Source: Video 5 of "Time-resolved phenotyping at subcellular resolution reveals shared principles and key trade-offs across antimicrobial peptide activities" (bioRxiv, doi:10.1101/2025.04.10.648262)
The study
The authors use time-lapse microscopy and microfluidics to follow how natural and synthetic antimicrobial peptides affect single E. coli cells, at low density, in crowded populations and in biofilms.

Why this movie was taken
It tests a peptide on crowded cells when it arrives from one side. Strain CJW7753 grows at 37°C in a dead-end trench (about 7 µm wide, 34-38 µm deep) whose top opens onto a channel of flowing medium. Tachyplesin-1 (Tac1, 2X MIC, twice the lowest dose that stops growth of a dilute culture) is later added to the flow; a "+ Tac1" label appears, and the dotted line in the kymograph probably marks its addition. Panels, left to right: phase contrast; RplA-GFP (ribosomes, green); HupA-mCherry (DNA, purple to yellow with rising signal); positions of tracked cells; kymograph of their positions over time. Dots and tracks are coloured by growth rate (blue: around or below zero; black, brown, pink: increasingly fast). One frame per min, clock in h:min, 00:00 to 09:58. Scale bar length not stated.

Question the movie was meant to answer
How does growth of cells at different positions along the trench change over time, before and after the peptide is supplied?

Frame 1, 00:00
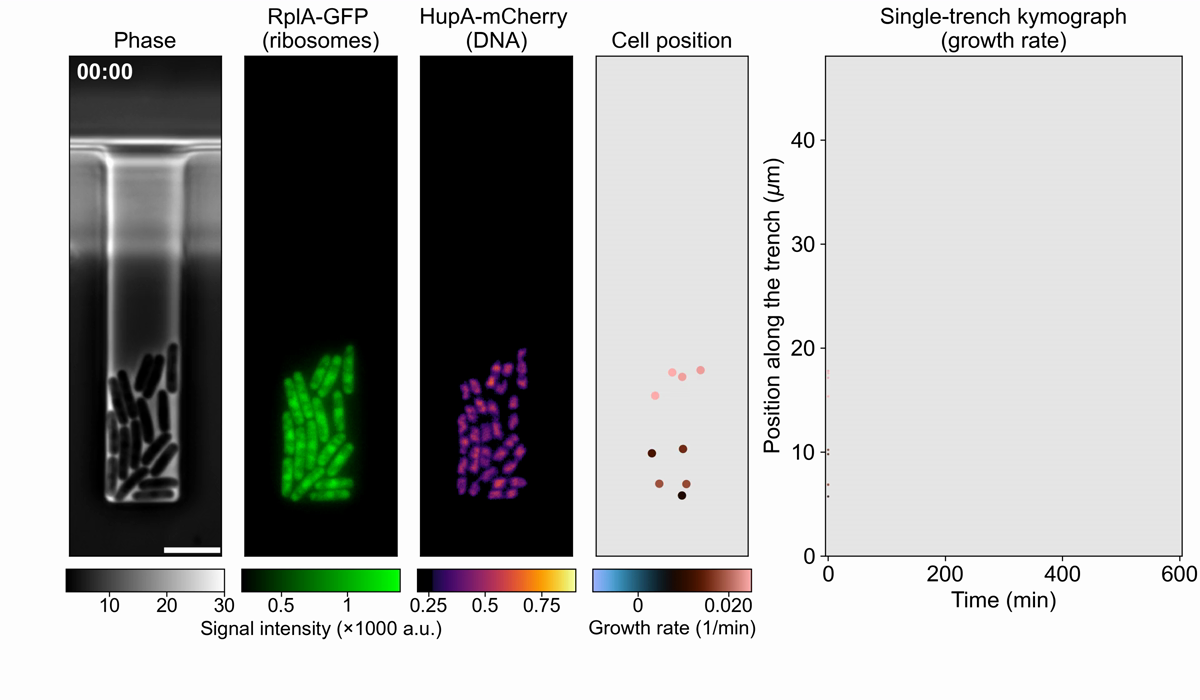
A small clonal population of *E. coli* is growing in a dead-end trench, where growth pushes cells toward the mouth. Nutrients must diffuse in from the flowing channel, and the peptide will later take the same route. RplA-GFP marks ribosomes, the protein-making machinery, and HupA-mCherry marks the nucleoid through the DNA-binding protein HU. Tachyplesin-1 is a cationic hairpin peptide known from other work to bind and permeabilise bacterial envelopes. Because cells bind such peptides, those nearest the mouth could deplete the supply and shield deeper neighbours; the experiment can test this by following growth against depth.

For now the cells look healthy and no peptide has been added. About twenty intact rods, dark in phase, occupy the closed half of the trench, with open medium above them. Many carry two or more separate nucleoids, as expected when replication and segregation keep pace with growth, and ribosomes are enriched between the nucleoids and at the poles. The tracked cells nearest the mouth grow at about 0.02 per min or faster, a doubling time of roughly 35 min or less, while deeper ones grow more slowly but still positively. Nutrient depletion or confinement could probably explain this difference, but nine tracked cells at one time point cannot establish a gradient.

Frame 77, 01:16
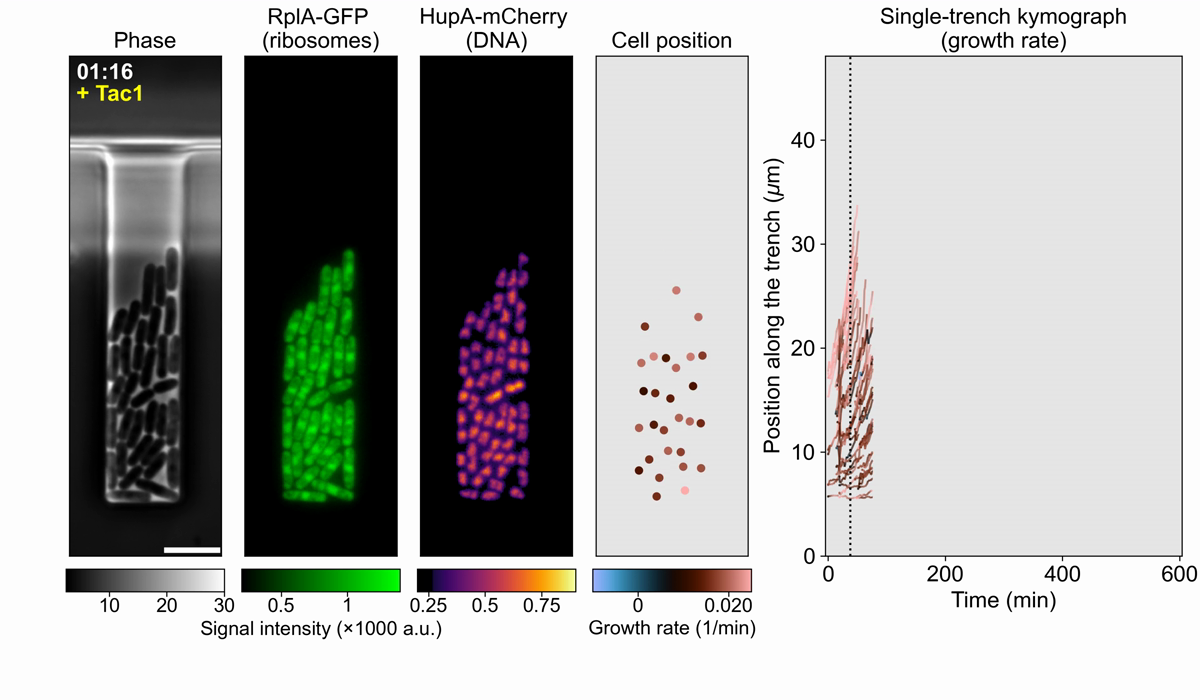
The cells keep growing through the first 38 minutes of Tac1 exposure, but the population repeatedly loses growing cells from its mouth side. Growth and division first packed the trench with aligned rods. Growth rises from about 0.015 per min near the closed end to 0.024 near the front just before Tac1 enters the flow at 00:38, supporting the depth gradient suggested earlier, probably from nutrient supply.

One or two rods at the tip vanish at 00:26, before any peptide, so loss does not require Tac1. The larger loss is abrupt: the front nears the mouth at 00:53 and retreats about 7 µm by 00:55. A file of rods left along one wall is gone by 01:06. No tracked layer had stopped growing, so flow probably carries off protruding healthy cells; their paleness lies in a brighter optical zone and does not show permeabilisation.

The remaining tracks still grow, fitting shielding or a delayed effect. HupA-mCherry brightens modestly, first in deep cells before Tac1, then more widely. Deep growth rates stay near 0.016 per min meanwhile, so reduced dilution of HU explains this poorly; the cause is open.

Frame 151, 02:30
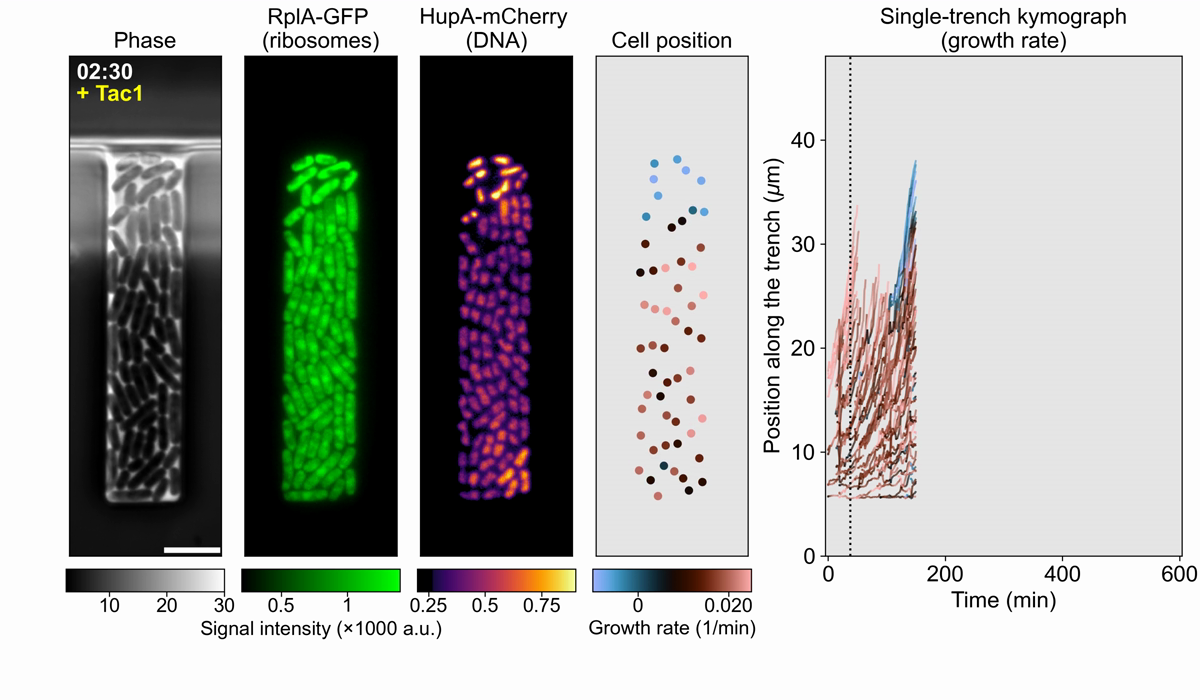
Tac1 now appears to stop the outermost cells while their deeper neighbours keep growing, and the column begins to hold together. Until about 01:44 growing rods are still lost from the front every 6-10 minutes, holding it around 25-30 µm. The first readings near or below zero appear there between 01:45 and 01:50, about 70 minutes after peptide addition. The front then advances steadily; a lone rod left near the mouth at 01:53, whose HupA-mCherry brightens within minutes, is gone by 02:04. By 02:30 arrested cells form a layer several cells thick at the mouth, pushed outward by growing cells beneath.

These cells have intense, condensed HupA-mCherry and brighter RplA-GFP, so they have not lysed outright. They may still be permeabilised: *E. coli* permeabilised by another cationic peptide, LL-37, kept its ribosomes and HU [PMC6338858]. Slight shrinkage, as negative growth suggests, could concentrate both markers.

This outside-in arrest, opposite to the nutrient gradient, supports shielding: outer cells probably absorb peptide, as arrested *E. coli* do with LL-37 [PMC6298785]. HupA-mCherry has dimmed in many interior cells, making a direct Tac1 effect on their earlier brightening less likely.

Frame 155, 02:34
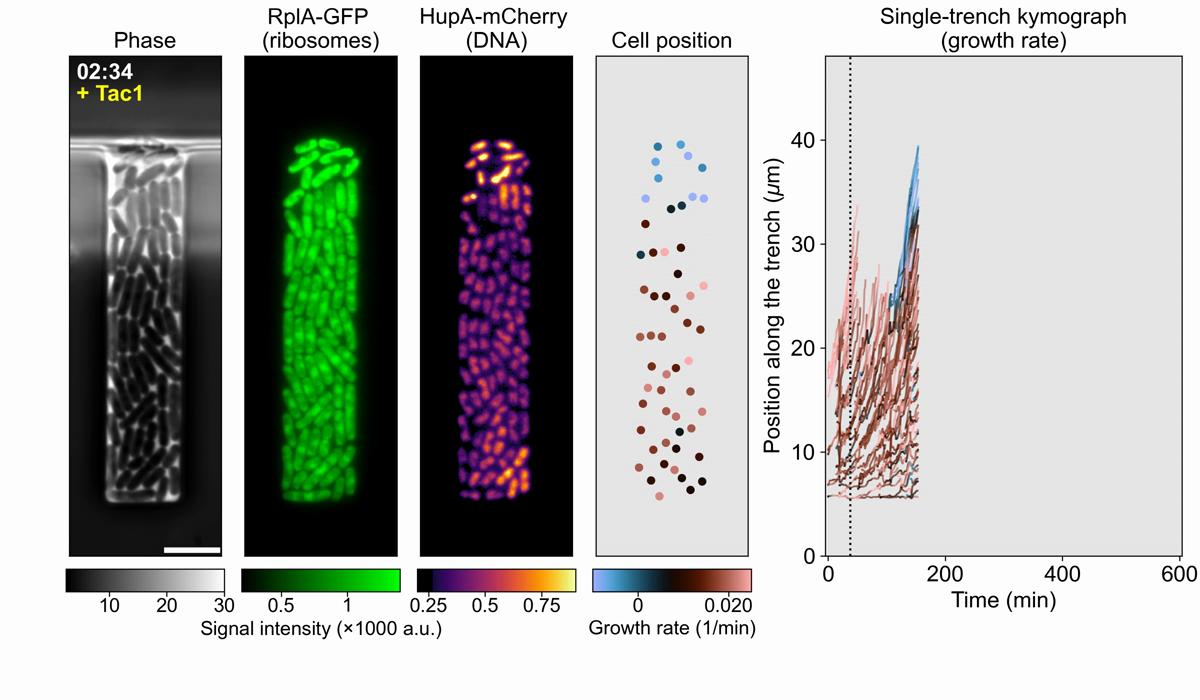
The growing interior is still pushing the arrested cap outward as a coherent layer, while slowing spreads into the cells just behind it. The front advances about 1.5 µm in four minutes and reaches the trench mouth with no cell visibly lost. An interior roughly 28 µm long growing at 0.01-0.015 per min would supply that speed.

Behind the cap, one wall-side cell passes from near zero to clearly negative growth, and two central neighbours slip toward zero. Deeper still, a row that was growing fast at 02:30 slows progressively to low positive rates. Tac1 is probably penetrating as the outer cells saturate, although outward transport also carries interior cells closer to the source. At least one newly slowed wall-side cell still has dim HupA-mCherry, suggesting that growth falters before the nucleoid signal intensifies.

At the closed end, the nearly arrested cell noted earlier is back to slow positive growth, so its dip is weak evidence for nutrient limitation.

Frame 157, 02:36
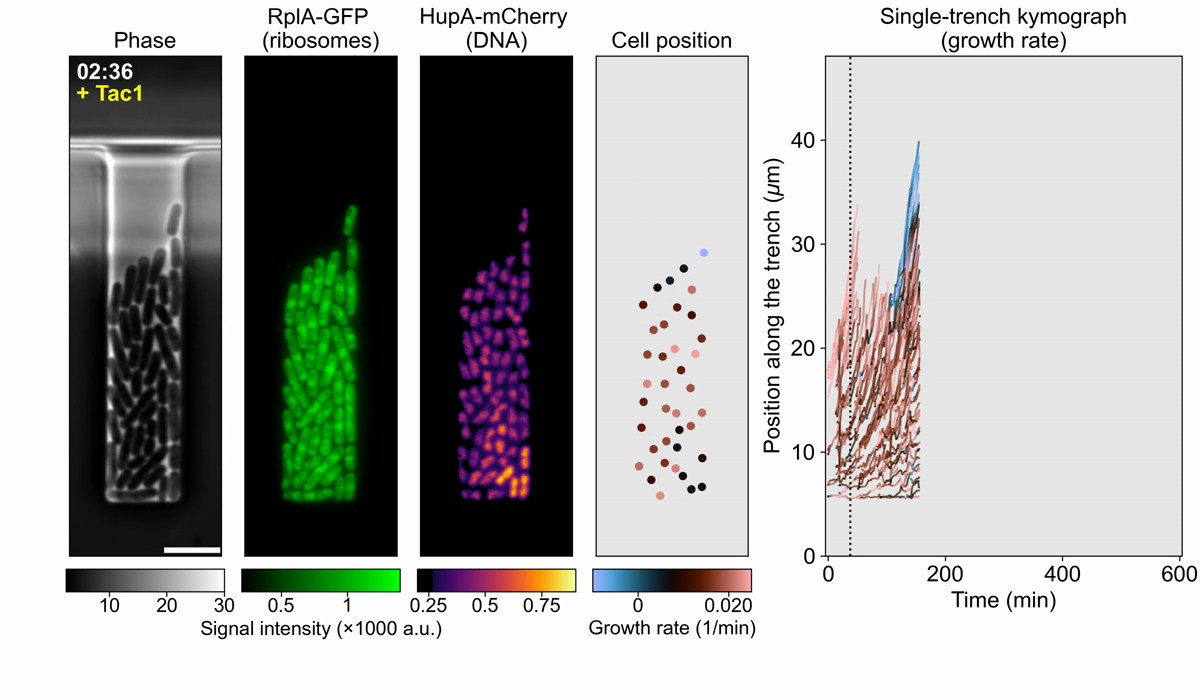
The trench abruptly loses its whole arrested cap, plus several rows of still-growing cells behind it, about a third of the population's depth. The cap was still intact and advancing at 02:35; one minute later it is gone, leaving a slanted front and a short file of cells along one wall. Lysis would hardly remove so many intact, ribosome-filled rods together, so detachment is more likely: growth probably pushed the cap into the channel, where flow pulled it away with attached neighbours. Tac1 could have made the cells stick together, but that is a guess.

The loss removes the shield along with any peptide it had bound. Newly exposed cells still have dim HupA-mCherry, so they lack the cap's condensed state. A few at the front grow slowly and one reads negative, though sudden displacement could distort these rates. Deeper cells barely move and mostly keep growing. The front's retreat therefore reflects cell removal, and the shielding layer must now form anew.

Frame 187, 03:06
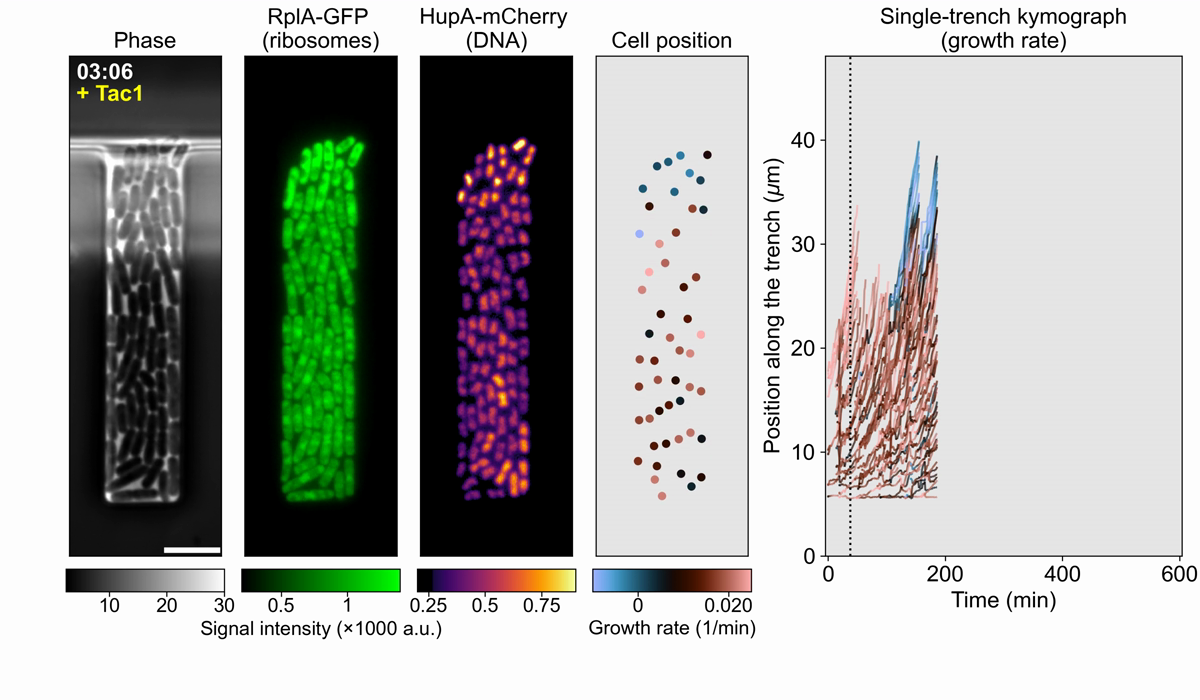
The population rebuilds its arrested cap within about 15 minutes, showing that the newly exposed cells had been sheltered rather than resistant. By 02:41 a few front cells are at or below zero growth, and by 02:51 they form a layer. The first arrest took about 70 minutes to appear, so perhaps these cells already carried sublethal Tac1, or peptide delivery was initially delayed.

Growth fails first: HupA-mCherry becomes intense mainly between 02:46 and 03:01, and RplA-GFP rises more modestly. Shrinkage alone should concentrate both similarly, so the nucleoids probably also compact. By 03:06 most cap cells have returned from negative to near-zero rates, suggesting that shrinkage is ending without regrowth, while their ribosome signal is retained.

The interior pushes the front about 10 µm to the mouth in 30 minutes, matching its growth. Fast growers persist only a few micrometres behind the cap, which barely thickens after 02:56, strengthening the case for shielding. One wall-side cell slightly deeper is shrinking, so the boundary is not perfectly sharp.

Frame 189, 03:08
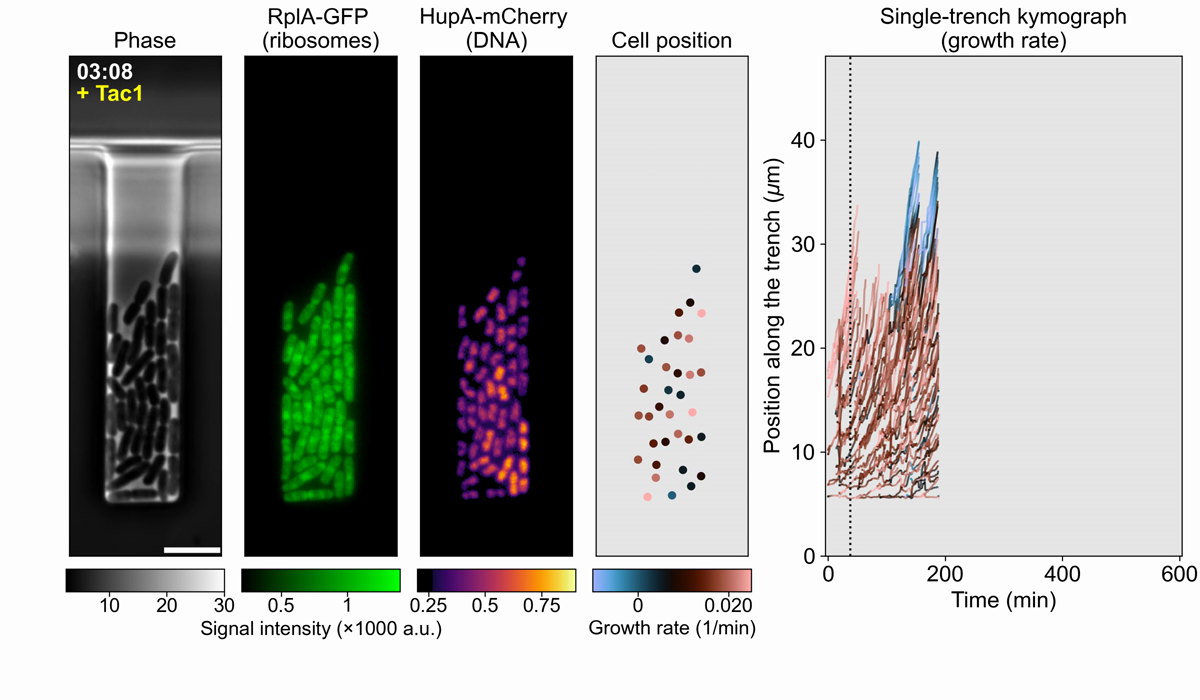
The population sheds its arrested cap a second time, again just as growth has pushed that cap to the mouth. The cap is intact at 03:07 and absent at 03:08, along with growing cells up to about 10 µm behind it. Recurrence after 32 minutes strengthens the case for mechanical detachment: the growing interior probably feeds dead or stalled cells into the flow, which drags away attached neighbours. Such rapid, collective loss still argues against lysis.

Shedding also carries off whatever peptide the cap had bound. The new front slants along the same wall as before, and the remaining rods are more loosely packed. They keep their RplA-GFP signal and mostly dim HupA-mCherry, with no condensed cap yet. Several tracks dip toward zero, but one is at the closed end, so displacement or tracking error is as likely as Tac1. Distance alone should protect little, because a small peptide would diffuse across the emptied trench within about a second; shelter depends on cells binding it.

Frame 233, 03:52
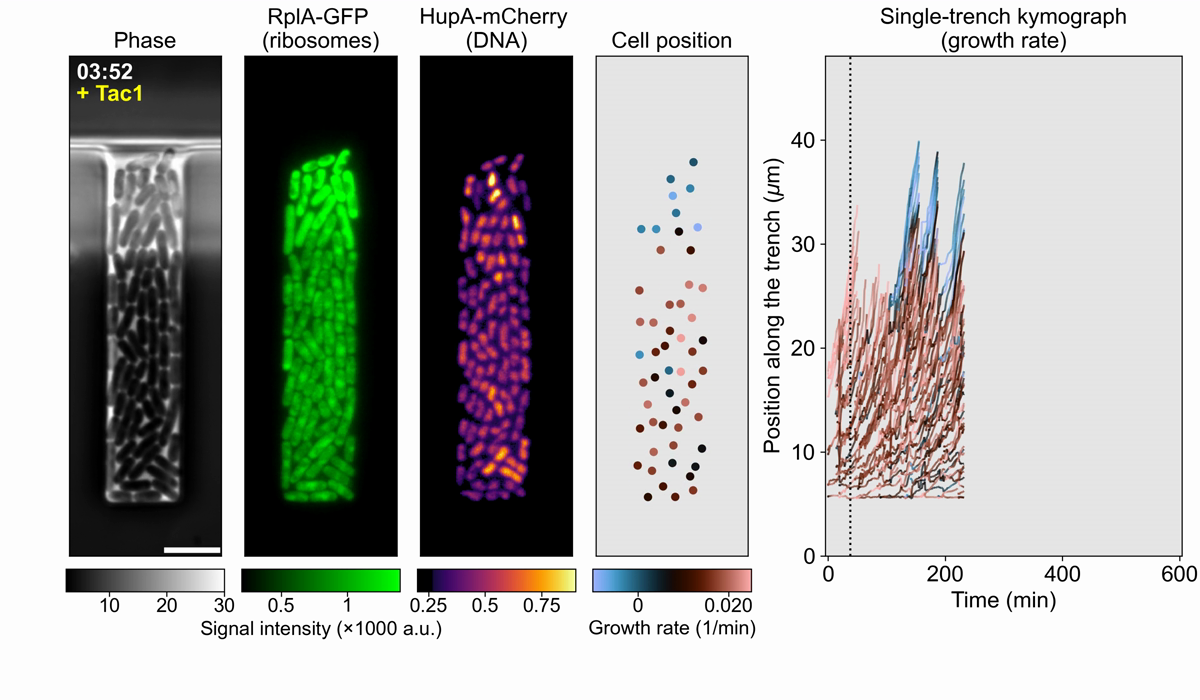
The population builds a third arrested cap, repeating the cycle of growth, outer-cell arrest and refilling. The first front cells are at or below zero growth by about 03:14, while the interior keeps growing. The front moves only about 2 µm by 03:30, probably because growth first fills the loosely packed trench, then advances about 8 µm to the mouth by 03:52. The cap has not yet shed.

The cap also thickens from behind: a row slow-growing at 03:37 is carried outward and reaches zero or negative growth by 03:52, as its HupA-mCherry intensifies. Elsewhere in the cap that signal becomes uneven while RplA-GFP keeps rising, so nucleoid brightening may be transient. Shrinkage, or continued GFP maturation without dilution, could raise the ribosome signal.

One of the dips at 03:08 was real: a wall-side cell mid-trench stays arrested while neighbours grow past it. Its bright HupA-mCherry fades from about 03:40, perhaps through DNA loss or HU release, while its RplA-GFP is retained. Its isolation among growers suggests cell-to-cell variation or uneven peptide exposure.

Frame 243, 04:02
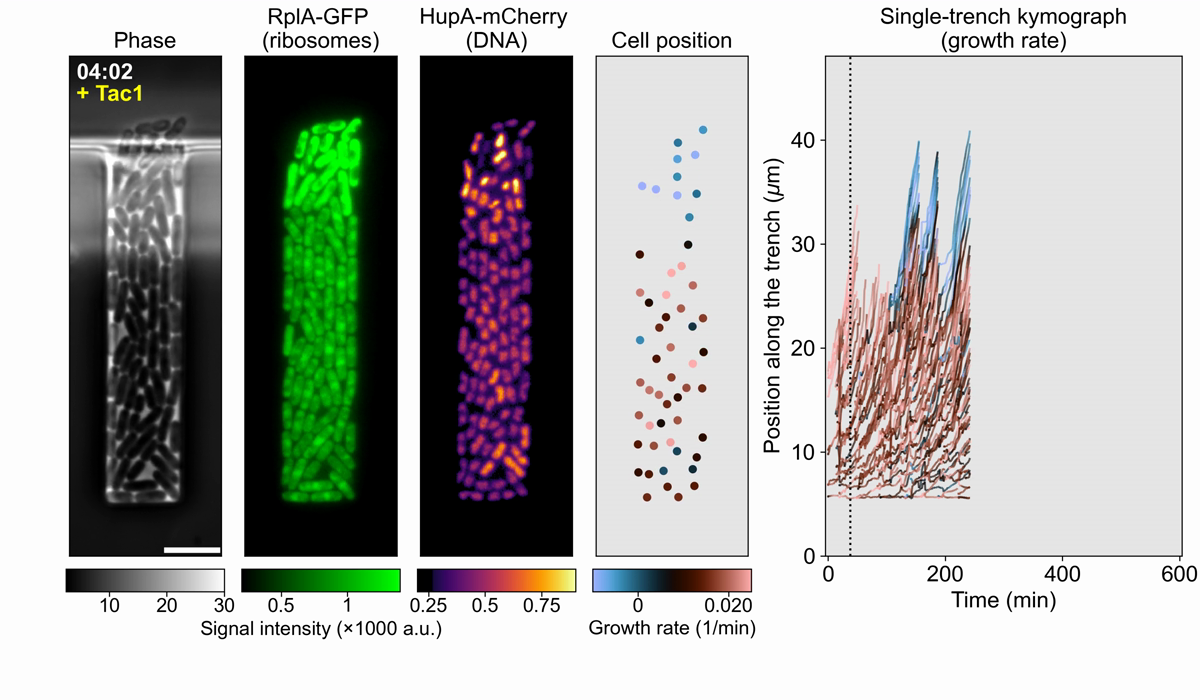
The growing interior now extrudes the third arrested cap through the trench mouth, and the cap stays in one piece. It protrudes by 03:59, and by 04:02 its outer cells stick out into the flowing channel, slightly farther than the two earlier caps had reached when they were shed. Reaching the mouth is therefore not enough to detach the cap. Contact with wall-confined cells behind, or adhesion between cells, probably holds it until flow drag wins.

The cap moves almost as a block: its tip advances 3.1-3.5 µm and its rear 3.2-4.2 µm, the most along one wall. Only that side of the arrested zone is clearly compressed. Two cells there go from near zero to clearly negative growth, and RplA-GFP brightens further. This fits shrinkage concentrating the contents, though tighter packing could contribute.

Arrest also reaches deeper cells: one slow-growing cell and a faster one behind it turn negative as both are carried outward. Fast growers remain a few micrometres behind them, so the shelter still holds. The arrested wall-side cell mid-trench has not recovered.

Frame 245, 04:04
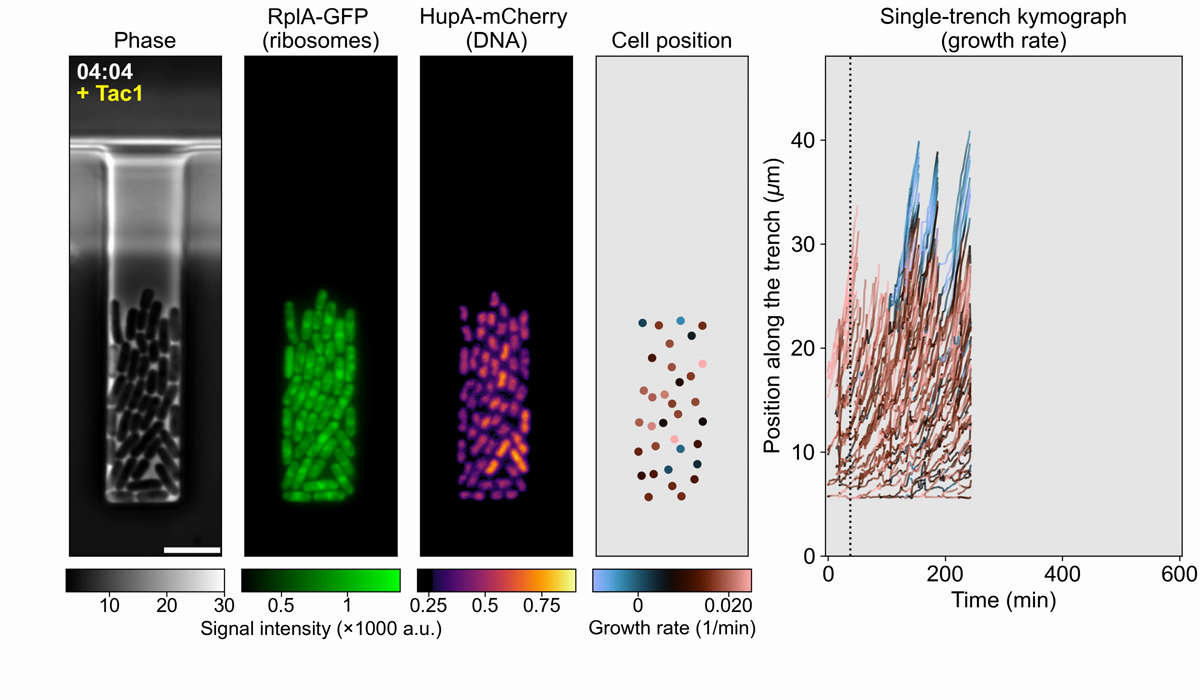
The population sheds its third arrested cap. About five minutes after beginning to protrude into the channel, the cap disappears between 04:02 and 04:03 along with roughly 8-10 µm of growing cells behind it, about half the population's depth. At 04:03 two intact rods float free in the emptied trench, with RplA-GFP retained, dim paired nucleoids and positive growth estimates; a minute later they are gone too. These stragglers are the clearest evidence yet that living cells detach rather than lyse. The protruding cap probably caught the flow and pulled neighbours out through cell-cell contact or suction.

Caps were shed 32 and then 55 minutes apart, so timing probably depends on refilling and on how long the cap holds, not on a fixed killing time.

Cells at the closed end barely move and mostly keep growing, still with brighter HupA-mCherry. The new front is uneven but uncondensed. A few of its cells read near zero, too soon after the loss to attribute to fresh Tac1 exposure. The arrested wall-side cell stays behind, about 20 µm along the trench. It is paler in phase than growing neighbours but still carries RplA-GFP, so it has probably lost density before its ribosomes.

